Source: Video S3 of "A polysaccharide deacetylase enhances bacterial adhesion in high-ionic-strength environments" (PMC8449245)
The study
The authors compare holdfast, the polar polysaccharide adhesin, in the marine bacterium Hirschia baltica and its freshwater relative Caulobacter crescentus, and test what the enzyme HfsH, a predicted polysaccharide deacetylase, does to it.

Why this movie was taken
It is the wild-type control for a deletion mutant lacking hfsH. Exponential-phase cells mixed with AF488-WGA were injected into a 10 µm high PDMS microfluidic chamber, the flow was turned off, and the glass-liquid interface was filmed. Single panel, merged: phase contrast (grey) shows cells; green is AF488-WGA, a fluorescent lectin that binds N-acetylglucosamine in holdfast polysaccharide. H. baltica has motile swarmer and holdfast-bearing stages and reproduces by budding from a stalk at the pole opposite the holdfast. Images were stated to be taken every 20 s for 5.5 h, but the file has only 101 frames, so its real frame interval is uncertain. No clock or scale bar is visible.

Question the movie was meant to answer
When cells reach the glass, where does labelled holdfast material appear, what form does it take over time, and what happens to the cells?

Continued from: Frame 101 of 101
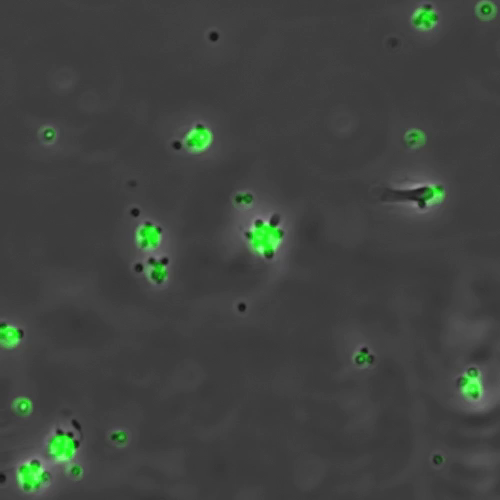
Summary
*Hirschia baltica* swimmers touch the glass and either leave or settle, and most settlers later expose WGA-binding holdfast at the attached pole. No clock is visible: 101 frames span about 33 min at 20 s each, or 5.5 h at about 3.3 min each. Budding favours the longer span: one stalk lengthened from about frame 4 to 44, swelled at its tip from about frame 50, and its tip body was gone at frame 62. That is 3 h at 3.3 min per frame but only 19 min at 20 s; in the related budding bacterium *Hyphomonas*, separating the chromosome origins inside the mother alone takes 10–55 min [PMC6650430].

At frame 1, several cells already hold compact holdfasts, and all these sites last to frame 101, most of them broadening. By frame 27, early settlers, including the cell above the side-on one, had gained label in place. At frames 32–34, four more cells landed bare, and they and other late starters labelled between about frames 40 and 57. Total label about tripled over the film. Exposed polymer also collected cells: from about frames 54 to 90, small holdfasts grew into rosettes by abrupt additions, probably captured swimmers. Most other visitors left within a frame or two. At the end, recent settlers, such as the cell below the central holdfast, remained bare but held. Two faint dark bodies suspected at frame 1 of being arrivals never changed, so they are probably debris. Attached cells extended stalks; one probably released a bud at frames 61–62, and another stalk at the same holdfast was growing a tip body at the end.

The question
The movie answers this partly. Labelled holdfast appears where a cell has already settled: around one pole in the side-on cell (frame 1), and as rims or discs around cells probably viewed end-on. Cells still bare at frame 43, including the one beside the central holdfast, carry label by frame 70. The material spreads into compact, nearly round patches without visible trails through frame 101. Labelled cells stay attached, and several holdfasts gather neighbours (frames 70, 90 and 101). In the companion film (mmc5.mp4, presumably the mutant), label instead forms elongated strands at many cells, and at frames 70–71 a cell leaves its label behind on the glass. That contrast supports reading this film as wild type.

Secretion rate is not answered, because the interval is uncertain and lectin binding takes time. Nor is adhesive strength, since nothing pulled on the cells. The films alone do not confirm strain identity or that HfsH causes the difference.

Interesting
1. Settlers hold position before label appears, after very different delays: about 4 frames for the cell above the side-on one, 6 for the late upper-right newcomer, 17 for the lower-right cell and 23 for the long-bare cell left of centre. At the likelier interval that is roughly 13 to 75 min. Cells may differ in cell-cycle stage, with pili or thin holdfast holding them meanwhile. The delays are clear, the cause is not. Test synchronised swarmers, pilus mutants and holdfast-null cells.

2. Weakly labelled holdfasts gain unlabelled bodies, as at the lower-right cell by frame 90. A neighbour's polymer may be enough to bind a swimmer. Capture is likely, though tilting could mimic some steps, and released buds could supply some of the newcomers. Mix fluorescent holdfast-null swimmers with wild-type rosettes.

3. Holdfasts at some single cells seem to plateau: label on the cell above the side-on one rises for about 35 to 45 frames and then levels off, and the lower-left ring gains only about a third by mid-film, while the upper multi-cell group left of centre grows more than fourfold between frames 43 and 90. In Caulobacter, WGA signal also stops rising about 30 min after attachment, although the holdfast keeps thickening, because the lectin mainly reports its surface [PMC3689610]. Secretion may stop per cell, with partners adding more. I am unsure, because focus, bleaching and lectin depletion interfere, and the upper-left holdfast grew with few visible cells. Pulse-label with two lectin colours and quantify unsaturated signal per cell.

